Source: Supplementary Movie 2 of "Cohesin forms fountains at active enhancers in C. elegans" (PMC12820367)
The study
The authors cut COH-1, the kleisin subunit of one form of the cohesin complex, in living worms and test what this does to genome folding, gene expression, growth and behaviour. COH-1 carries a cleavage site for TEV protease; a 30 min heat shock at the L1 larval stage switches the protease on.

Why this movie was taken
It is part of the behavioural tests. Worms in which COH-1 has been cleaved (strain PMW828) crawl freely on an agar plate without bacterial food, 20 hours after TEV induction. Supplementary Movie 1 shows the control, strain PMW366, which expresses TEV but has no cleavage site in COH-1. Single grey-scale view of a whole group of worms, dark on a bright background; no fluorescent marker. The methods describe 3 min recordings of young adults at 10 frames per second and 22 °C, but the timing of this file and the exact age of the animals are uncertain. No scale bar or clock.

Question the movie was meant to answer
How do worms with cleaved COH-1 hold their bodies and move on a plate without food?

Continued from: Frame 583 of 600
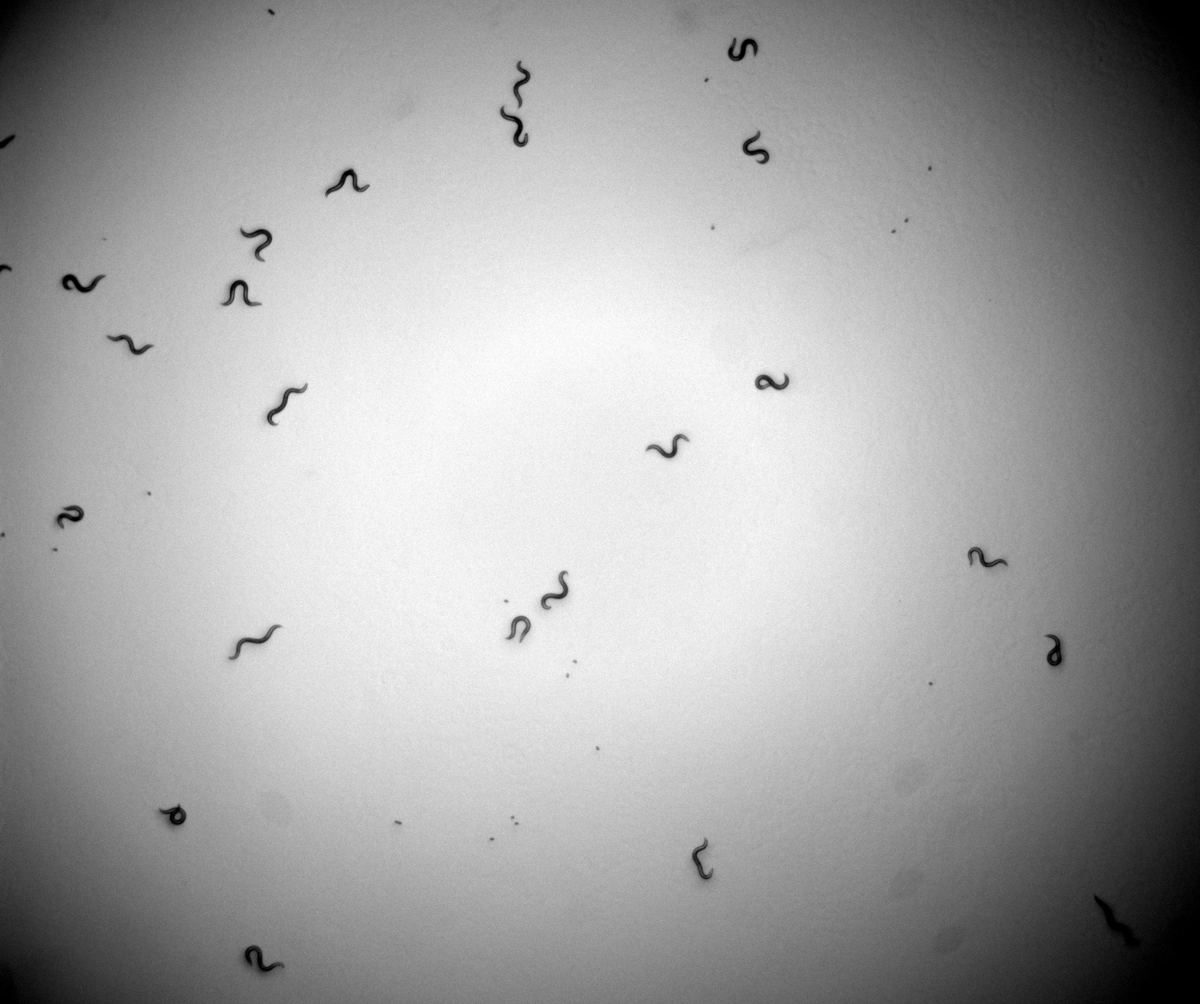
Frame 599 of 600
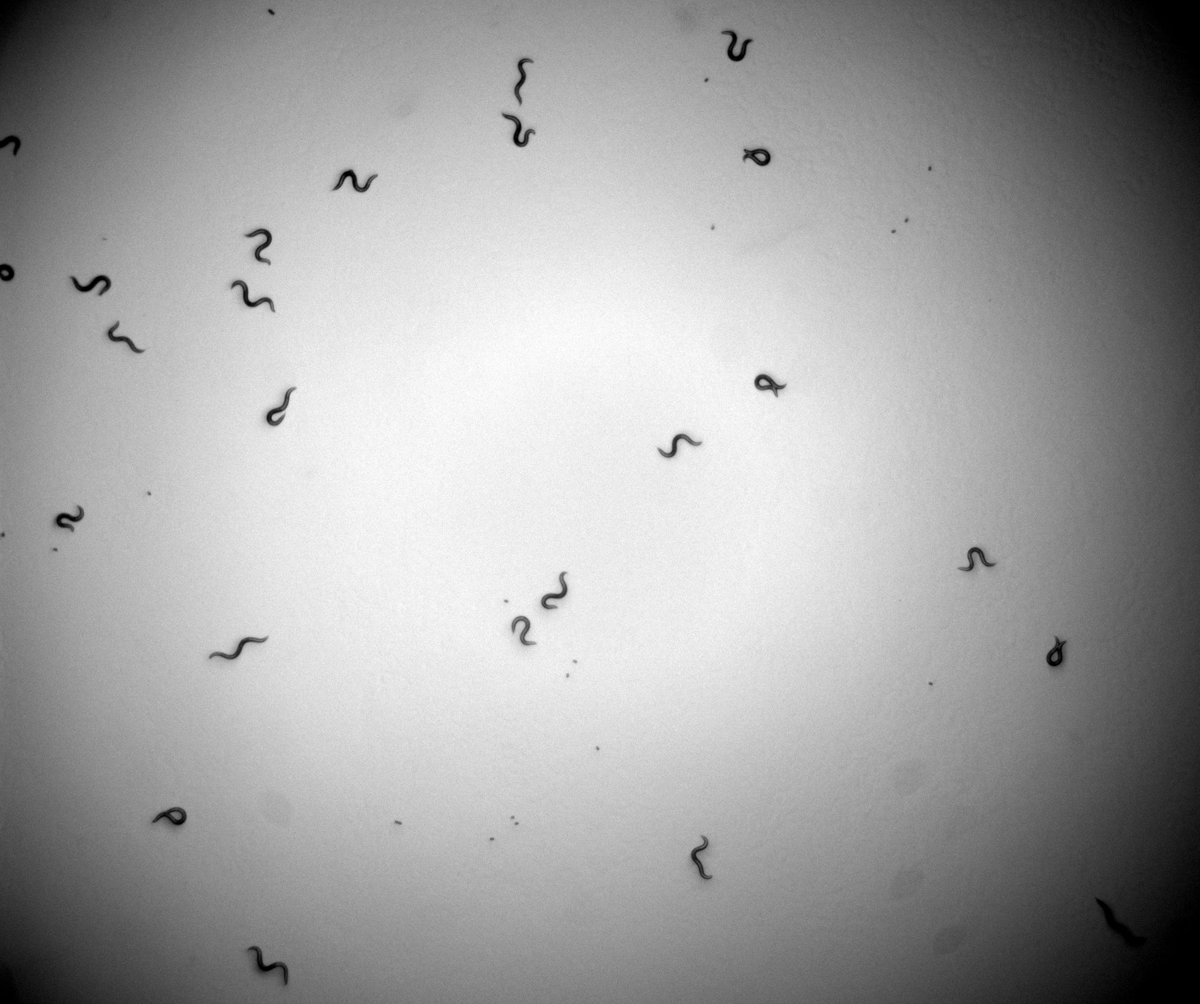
The worms' motor circuits end the movie as they ran through it, launching slow waves whose bends often grow too deep before they pass on. The worm right of centre and the lower right-edge worm, both already hooked shut, cross themselves until both ends project from one loop. An upper right-hand worm goes from an S to the same shape, so this sequence has now recurred in many animals. In a left-hand worm, one end curls from a shallow hook into a loop as the other is drawn after it. Most loops whose start could be tracked began at the end leading the travel, so bend depth probably overshoots where the wave starts; some may be omega turns.

Opposing muscles still release bends: a looped left-hand worm unfolds into a W before hooking its other end, an omega-shaped one opens into an S, and a lower left-hand loop begins to lengthen. A shallow lower left-hand worm advances about a quarter of its length. Rhythm and propagation therefore survive COH-1 cleavage, though the rhythm is slower than in the control. What appears poorly limited is bend depth and release. Altered stretch feedback is one candidate; a general loss of GABA fits less well, since it makes body bends shallow (PMC3614513).

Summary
Each worm's motor circuit contracts body-wall muscle alternately on the dorsal and ventral sides and passes the bend along the body to crawl. The frame-to-time conversion is uncertain, so I use frame numbers. About twenty worms start with S or W postures and roughly four loops (frame 1). All four loops open by frame 31, one refolding at once, and retrograde waves drive travel by frame 57. From frames 83 to 115, more bends overshoot into self-contact. Through frames 143–451, loops open and re-form, sometimes with successive bends of opposite sign; even a shallow, nearly still worm coils by frame 387. Long holds also end: a left-hand knot, wound by frame 417, clears by frame 517, and an edge worm that coils fully by frame 553 uncoils by frame 583. New loops are still closing at frame 599. Throughout, some worms advance about half their end-to-end length per interval, while two near the left edge end within a quarter of a body length of where they began. Wave generation persists; bend depth and release vary.

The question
Worms with cleaved COH-1 hold deep S, W and omega-like postures and often curl until the body touches or crosses itself (frames 1, 143, 301, 451 and 599). They are not paralysed: bends alternate, travel from the leading to the trailing end and can produce progress (frames 57, 115, 417). Against the control movie, they are tightly curled or looped in about 19% of worm-frames, versus about 2%; a full wave takes about 60 frames, versus about 26; and net travel over 30 frames is about a sixth of a body length, versus more than half. TEV alone therefore does not explain the posture. This compares one film per strain and assumes equal frame rates; absolute speeds are not available. Omega turns may explain some brief loops. The movie cannot show whether neurons or muscle are at fault, or whether COH-1 is needed to finish the circuit or to run it.

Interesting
First, hooks often become mid-body loops with both ends projecting (frames 237, 417, 599), and one loop then opens at the far end (frame 269). Most loops whose start could be tracked began at the end leading the travel. This may be an oversized wave travelling along the body. I am fairly sure of the sequence, less of its meaning. High-magnification curvature tracking with head and ventral side marked would separate it from omega turns.

Second, the bends are deep but the waves slow. Loss of Gαo signalling, which raises acetylcholine release, deepens bends but speeds them up (PMC549551). Loss of GABA transmission slows undulation (PMC7986531) and deepens head bends (PMC4854516), but body bends become shallow (PMC3614513). Neither alone fits; loss of a stretch channel does deepen body bends (PMC4281349). Some coils also hold for longer than a wave cycle, then clear quickly as one end pushes out (frames 517, 583), perhaps a delayed switch to the next bend. Confidence in any mechanism is low. Calcium imaging of motor neurons, stretch-sensing neurons and muscle during holds could test it.

Third, animals differ: some travel with open bends while others loop repeatedly, and one changes from shallow to coiled (frames 331–387). Incomplete cleavage or normal behavioural variation could explain this. The difference is clear within this clip, its persistence uncertain. Longer single-worm tracking, followed by measuring intact COH-1 in each animal with a tagged protein, would test it.

